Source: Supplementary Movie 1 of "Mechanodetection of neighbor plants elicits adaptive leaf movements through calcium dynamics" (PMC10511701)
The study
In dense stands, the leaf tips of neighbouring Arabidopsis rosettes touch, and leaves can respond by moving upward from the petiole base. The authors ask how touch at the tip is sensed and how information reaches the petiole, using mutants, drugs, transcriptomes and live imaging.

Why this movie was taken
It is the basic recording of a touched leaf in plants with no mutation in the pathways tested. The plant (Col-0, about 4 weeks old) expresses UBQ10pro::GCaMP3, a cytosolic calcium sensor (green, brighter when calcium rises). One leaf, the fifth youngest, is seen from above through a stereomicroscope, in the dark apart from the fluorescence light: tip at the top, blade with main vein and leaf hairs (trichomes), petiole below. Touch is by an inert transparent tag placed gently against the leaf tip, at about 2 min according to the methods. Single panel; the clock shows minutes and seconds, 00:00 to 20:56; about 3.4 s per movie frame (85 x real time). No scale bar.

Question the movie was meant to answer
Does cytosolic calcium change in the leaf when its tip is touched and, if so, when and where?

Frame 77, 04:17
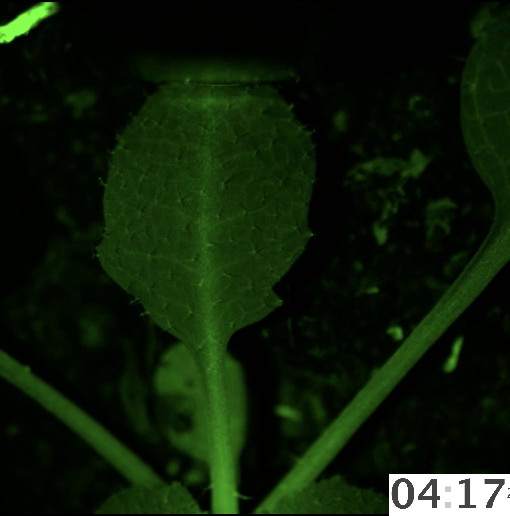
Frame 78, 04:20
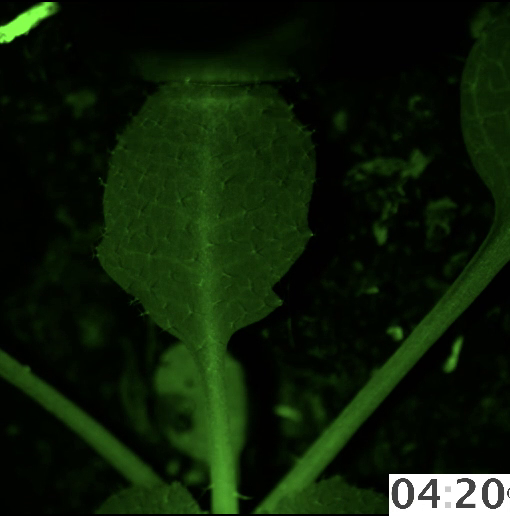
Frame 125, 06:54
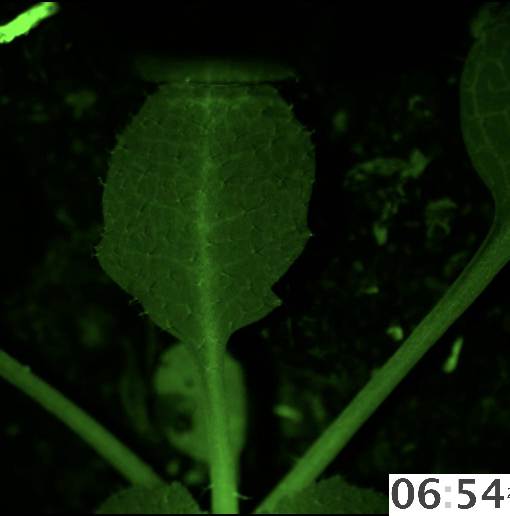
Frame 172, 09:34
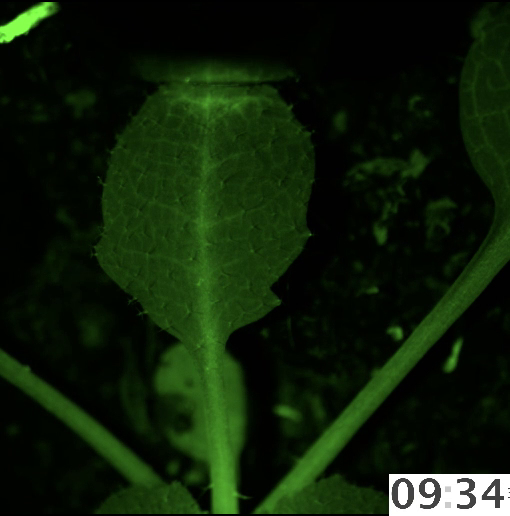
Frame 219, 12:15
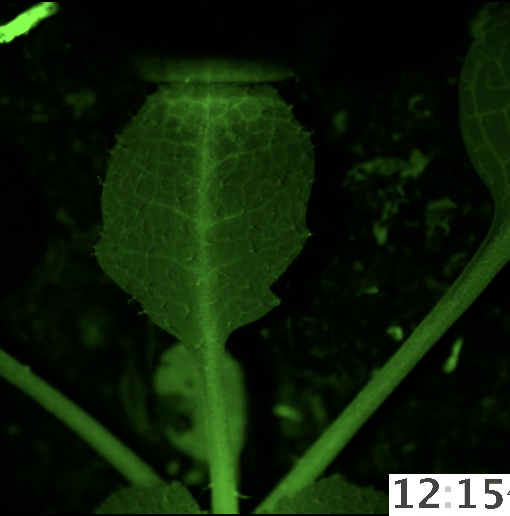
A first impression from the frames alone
One lasting contact produces two separate calcium rises, minutes apart, the later one stronger. Seen: GCaMP3 rises modestly near the contact from about 03:17, peaks at about 04:45-05:00 and eases. It then rises again from about 07:30, more strongly, and peaks at about 11:20-11:55 with no visible change in the tag. Established: a single step load on adapting mechanosensitive channels usually gives an early rise within seconds and then a decline. Inference: a larger second response suggests a slow process that builds up, such as an activating chemical accumulating in the wall space, delayed turgor or cell-wall relaxation at the bend, or a refractory tissue that fires again. Two episodes in one leaf cannot show a rhythm, and an unseen movement of the tag could be a second stimulus.

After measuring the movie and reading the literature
One lasting touch, repeated leaf calcium rises
When a plastic tag rested against one Arabidopsis leaf tip, calcium there rose modestly, dipped, and minutes later rose more strongly; the authors had already told reviewers they saw two such waves in most plants.

In the one wild-type tag-touch leaf filmed (1 of 1), calcium beside the tag rises more than once. GCaMP3 climbs to 1.50 times its early post-touch level at 4.6 min, dips to 1.37, makes a small bump at 6.4 min, and climbs to 2.15 at 11.6 min. The first reader's times and ranking hold. The decisive tests, a force record, wild-type replicate movies and removal of the tag between rises, cannot be run here, so the cause is untested.

Two corrections matter. The whole plant brightens: untouched parts gain roughly 25-50 % while soil stays flat, as in the paper's controls. Against an untouched leaf the first local excess is about 20 % and the late one about 70 %; in the band beside the tag both survive four of four references. Elsewhere the picture is weaker: the raw right flank has no separate first peak, the upper right blade shows only the late rise against the right leaf, and the middle bump is marginal. Also, in frames 78-81 a haze appears behind the tag and all plant tissue briefly jumps, but not soil. This falls on the first crest, though local excess was under way by about 3 min.

No discrete tag movement was established before the late rise. The blade creeps smoothly toward the tag by about 1.4 px, so the contact lasts but its load may change. The late half-rise advances 48 px along the upper midrib in 3.4 min, but is unordered farther down; the first rise looks nearly synchronous, with exceptions.

The glr3 triple mutant movie shows one small tip rise and the hairless gl1 movie none; neither is a wild-type replicate, and the toothpick movie is too short.

The source settles novelty. A reviewer noted in this movie 'two (or even more) waves', the last stronger; the authors then found two waves at the tip in the majority of plants, rarely three. The paper gives a first wave near 7 min and a peak at 13 min, and Fig. 3c plots shoulder and peak. With touch times aligned, the movie's peaks fall at about 365 and 780 s (inference). Fig. 6b, however, rises in one sweep.

Why a larger second rise occurs stays open. Chemical build-up, wall or turgor relaxation, refractory tissue and slow self-loading are all inference. Root touch responses read for comparison are single and fast; extracellular ATP gives two root peaks, a lead only. The finding is real in this leaf, but already noticed and acknowledged.

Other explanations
1. Changing load rather than one constant stimulus (about 25 % as a contributor to the late rise). FOR: the middle blade creeps about 1.4 px toward the tag, mostly after 5 min, and 2.7 px sideways (sign tested). AGAINST: creep is smooth, no jump at 7-8 min. No force record.
2. Discrete tag slip or second touch before the late rise (under 10 %). FOR: the tag line drifts slightly at 6.3-7 min before tracking is lost; the pooled tag region shifted 0.42 to 0.74 px between frames 115 and 140. AGAINST: this fits the strip beneath it brightening; the right end mark shows no step. The left mark is too noisy; vertical slip cannot be excluded.
3. First peak made or sharpened by the 04:20 event (sharpened about 20 %; wholly made under 10 %). FOR: coincident step. AGAINST: local excess from about 3 min; similar shoulder in the n = 11 mean.
4. Whole-plant brightening under excitation light. Shown for the slow common rise (Fig. 3c control), but does not remove the local peaks. Its cause is untested.
5. Two tissues (surface first, veins later) rather than one tissue firing twice (about 35 %, inference). FOR: upper right blade shows mainly the late rise against the right leaf; late rise has a vein pattern. AGAINST: the same band beside the tag shows both. Pixels here cannot separate tissue layers.

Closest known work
Nearest: PMC10511701 (source, opened with its peer review file). Same movie, same observation, reported as two, rarely three, waves. Left over here: only per-leaf timing, correction by untouched tissue, the 04:20 disturbance and the blade creep, all in one leaf; no new biological finding.
PMC8904797 (opened in passages): flicking or brushing trichomes starts concentric calcium waves; transient stimulus, no delayed second rise in passages read.
PMC7570281 (opened in passages): root touch response is rapid and monophasic; different organ and brief stimulus.
PMC10286661 (opened in passages): extracellular ATP gives two peaks in roots after a monophasic touch peak, within about 2 min; a lead for a secondary chemical only.
PMC12411437 and PMC4915525 (not opened, search hits only): background.

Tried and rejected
Repeated frames (none). Bleaching, gain or lamp drift as the source of the peaks (soil flat). Saturation (none in blade, frame tested). Image drift (0.2 px or less). Pooled tag-edge tracking first suggested a step near 6.3-7.5 min; separate landmarks did not support it, and the later 2-3 px jump of the tag line is read as a correlation mismatch when brightening tissue overruns the reflection. Lower-midrib strips hit window limits (many troughs at 6.41 min) and half-rise times there are unordered, so no speed is claimed below row 136. Early dips in Movies 2 and 4 are affected by compression blocks and tag placement and were not interpreted.

